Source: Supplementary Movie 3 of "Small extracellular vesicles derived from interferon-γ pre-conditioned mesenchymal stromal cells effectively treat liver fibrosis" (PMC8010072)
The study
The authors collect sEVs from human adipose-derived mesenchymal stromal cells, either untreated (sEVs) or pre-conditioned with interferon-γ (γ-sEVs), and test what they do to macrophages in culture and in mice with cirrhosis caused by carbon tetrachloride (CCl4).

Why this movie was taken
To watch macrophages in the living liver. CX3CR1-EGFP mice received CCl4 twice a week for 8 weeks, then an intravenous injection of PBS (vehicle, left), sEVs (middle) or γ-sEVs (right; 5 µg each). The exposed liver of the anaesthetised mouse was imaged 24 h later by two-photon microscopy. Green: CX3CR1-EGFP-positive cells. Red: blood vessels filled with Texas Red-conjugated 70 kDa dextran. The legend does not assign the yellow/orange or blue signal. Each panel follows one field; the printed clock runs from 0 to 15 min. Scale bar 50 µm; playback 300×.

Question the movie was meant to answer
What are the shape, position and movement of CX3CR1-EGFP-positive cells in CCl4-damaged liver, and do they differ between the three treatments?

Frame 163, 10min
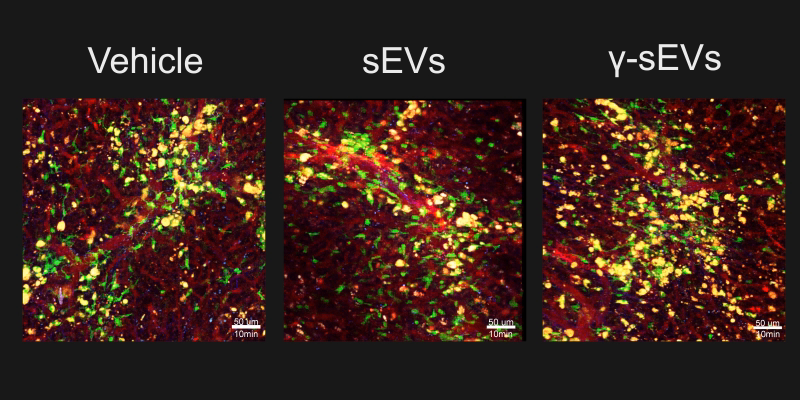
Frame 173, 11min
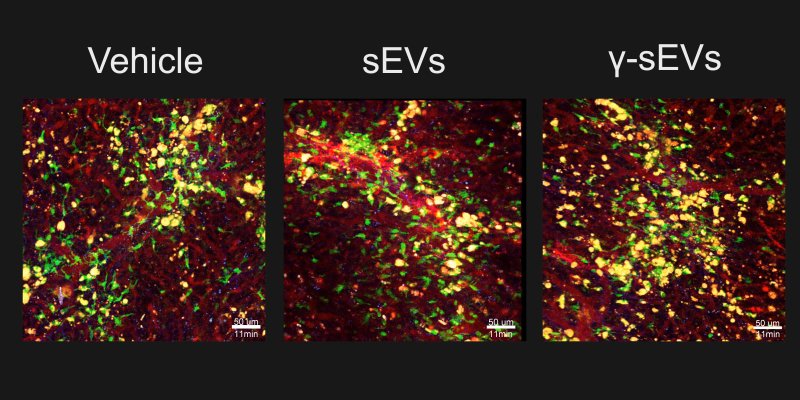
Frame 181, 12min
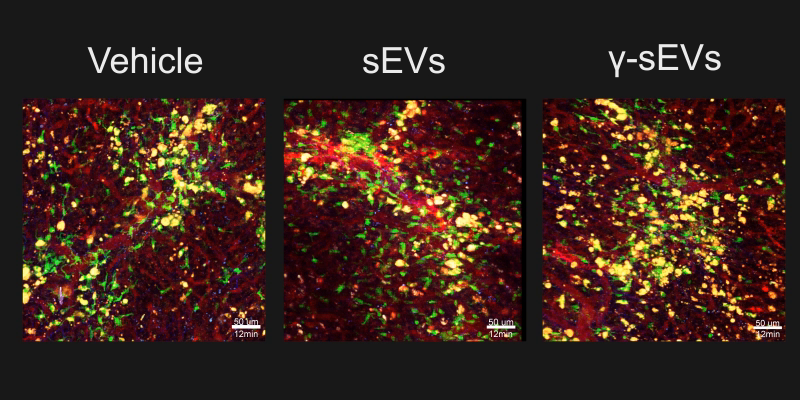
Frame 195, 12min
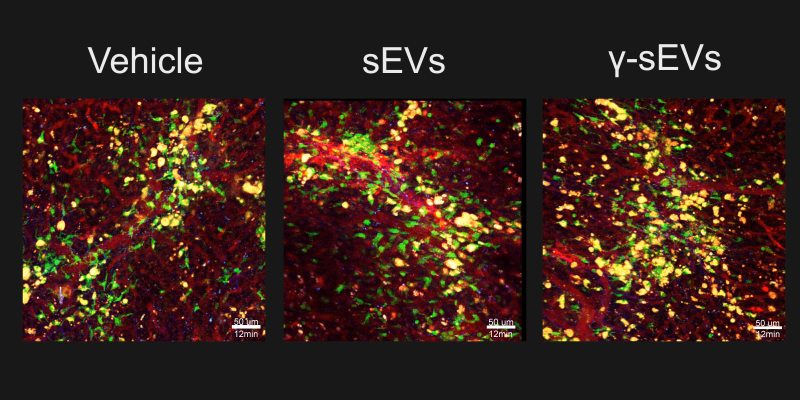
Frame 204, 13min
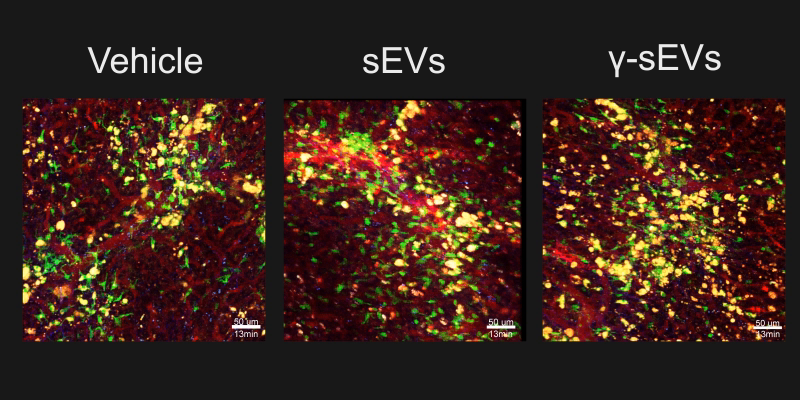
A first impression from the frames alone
CX3CR1-EGFP cell traffic in the sEV liver rises within minutes during imaging, 24 h after the dose. Frames: rounded and elongated EGFP cells increasingly fill gaps between settled cells from about 11 min. They remain after the soft image at 12 min sharpens, while round bodies and anchored cells keep their places. The notes' count is about 14 changing profiles per image here, 3 in the γ-sEV field and one or fewer in the vehicle field. Inference: a steady effect of a dose given 24 h earlier would give high traffic throughout, not a rise within the recording. The rise may be an acute local event, such as monocyte arrest after a flow change, a chemokine burst or a response to laser exposure, possibly in tissue already primed by sEVs. Slow drift into a monocyte-rich depth is the main alternative.

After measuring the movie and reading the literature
Macrophage numbers creep up steadily, not suddenly
In one vesicle-treated mouse liver field the number of green macrophages below a large vessel creeps up from the first minutes of a 15-minute recording instead of surging late, and the paper already reports that more such cells move into damaged areas after treatment.

What cannot be tested comes first: there is one field per treatment, one plane, no z-stack and no laser comparison, so depth drift, treatment specificity and cause stay open.

The question was whether CX3CR1-EGFP cells suddenly become busier in the sEV-treated liver about 11 minutes into imaging. The movie holds 30 distinct images per panel. I aligned each panel on its bright round bodies and counted green profiles. In the bed below and beside the large vessel the count climbs from 42 to 60, but it climbs from the start. In 5 of 5 nested sEV regions it already rises before 11 min, and neither a bend nor a step there improves the fit. Twelve artificial cells planted at that moment are found in 3 of 3 runs. In the whole field the net gain is small, 103 to 114, and absent over the last ten images.

Turnover is less clean. In the whole field appearances plus losses are 7.47 per image before and 7.57 after 11 min. In the bed they are 3.26 and 4.57, and in its deep part 1.79 and 2.86 (p=0.17 and 0.053). A planted rise of one visit per image is significant in 4 of 5 runs, so a doubling is excluded in the wide bed but a rise of 40-60% is not. An earlier rule shows a whole-field rise, but from about 5 min and none later. The first reader was right that sEV traffic is higher (roughly twice vehicle per cell) and the gaps fuller at the end; the late onset is not supported.

The late impression has an ordinary contribution: from frame 204 all channels step up together, body area grows, sharpness falls, and round bodies also appear more often late. Against drift as the whole cause, strict red-body counts in the bed are flat and vehicle loses its background pattern equally without a clear gain, though its strict count does rise slightly. I infer that some of the gain is real. The γ-sEV field gains too.

The argument for an acute event rested on the onset and loses its premise. The culture movies cannot test it.

The paper already counts cells migrating into damaged areas over 15 minutes: about 4 per field with either vesicle type, almost none with vehicle (Fig. 5c). It gives no time course. CX3CR1-GFP cells crawling in liver vessels at 7-8 µm/min are known.

Verdict: increase partly confirmed, acute rise not supported, the traffic difference in the source paper.

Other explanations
(1) Axial drift into a plane richer in EGFP cells gives all the net gain. For: background pattern changes, sharpness falls, body area grows, late body appearances rise. Against: strict red-body number is flat; moving cells visible. 0.4.
(2) Acute local event from about 11 min (arrest, chemokine, laser). For: late bed turnover is 40-60% higher, not significant; fuller gaps by eye. Against: no bend or step in number in 5 of 5 regions; whole-field turnover flat (7.47, 7.57). 0.08.
(3) Slow recruitment by exposure or imaging from the start. For: gain in both treated fields. Against: vehicle scarcely gains; no dose test. 0.1.
(4) Threshold artefact as red dims, as a contributor. For: the test uses a green-to-red ratio and loose red counts fall in all panels. Against: vehicle has the largest red loss (85 to 65) and a flat standard count. 0.15.
(5) Difference between fields unrelated to treatment: untestable with one field each. Rivals may act together.

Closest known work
Nearest: PMC8010072 (source, opened): same cells, movie and a 15-min migration count; differs in giving one total per recording. Left as new: only the time course (gradual, no 11-min onset) in one field per treatment.
PMC10945343 (opened passages): CX3CR1-GFP cells in CCl4-fibrotic liver, sessile 'interacting' and amoeboid 'mobile' cells in vessels at about 8 µm/min; no vesicles, no rise within a recording in the passages read.
PMC4072804 (opened passages): CX3CR1-GFP Ly6C-low monocytes crawl in liver sinusoids at about 7 µm/min and arrest near exposed schistosome eggs; different injury.
PMC5742122 (search result only): review of patrolling monocytes.
Searches for laser-induced recruitment and vesicle-driven recruitment kinetics gave nothing closer.

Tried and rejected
Thresholded G minus R counts: sensitive to red dimming, replaced by LoG counts at three thresholds. One-image peak linking: swamped by flicker, since near-stationary bodies also gave about 10 gains and losses per image. Global gain change as sole cause: slopes near 1.0 in red and green. My earlier statement that the deep bed is flat until image 26 (G minus R) does not hold with LoG counts, which rise over images 0-20 (p=6e-4). My earlier statement that turnover does not rise is narrowed: no rise in the whole field, a moderate late rise in the bed not excluded. Culture movies as controls: not comparable.

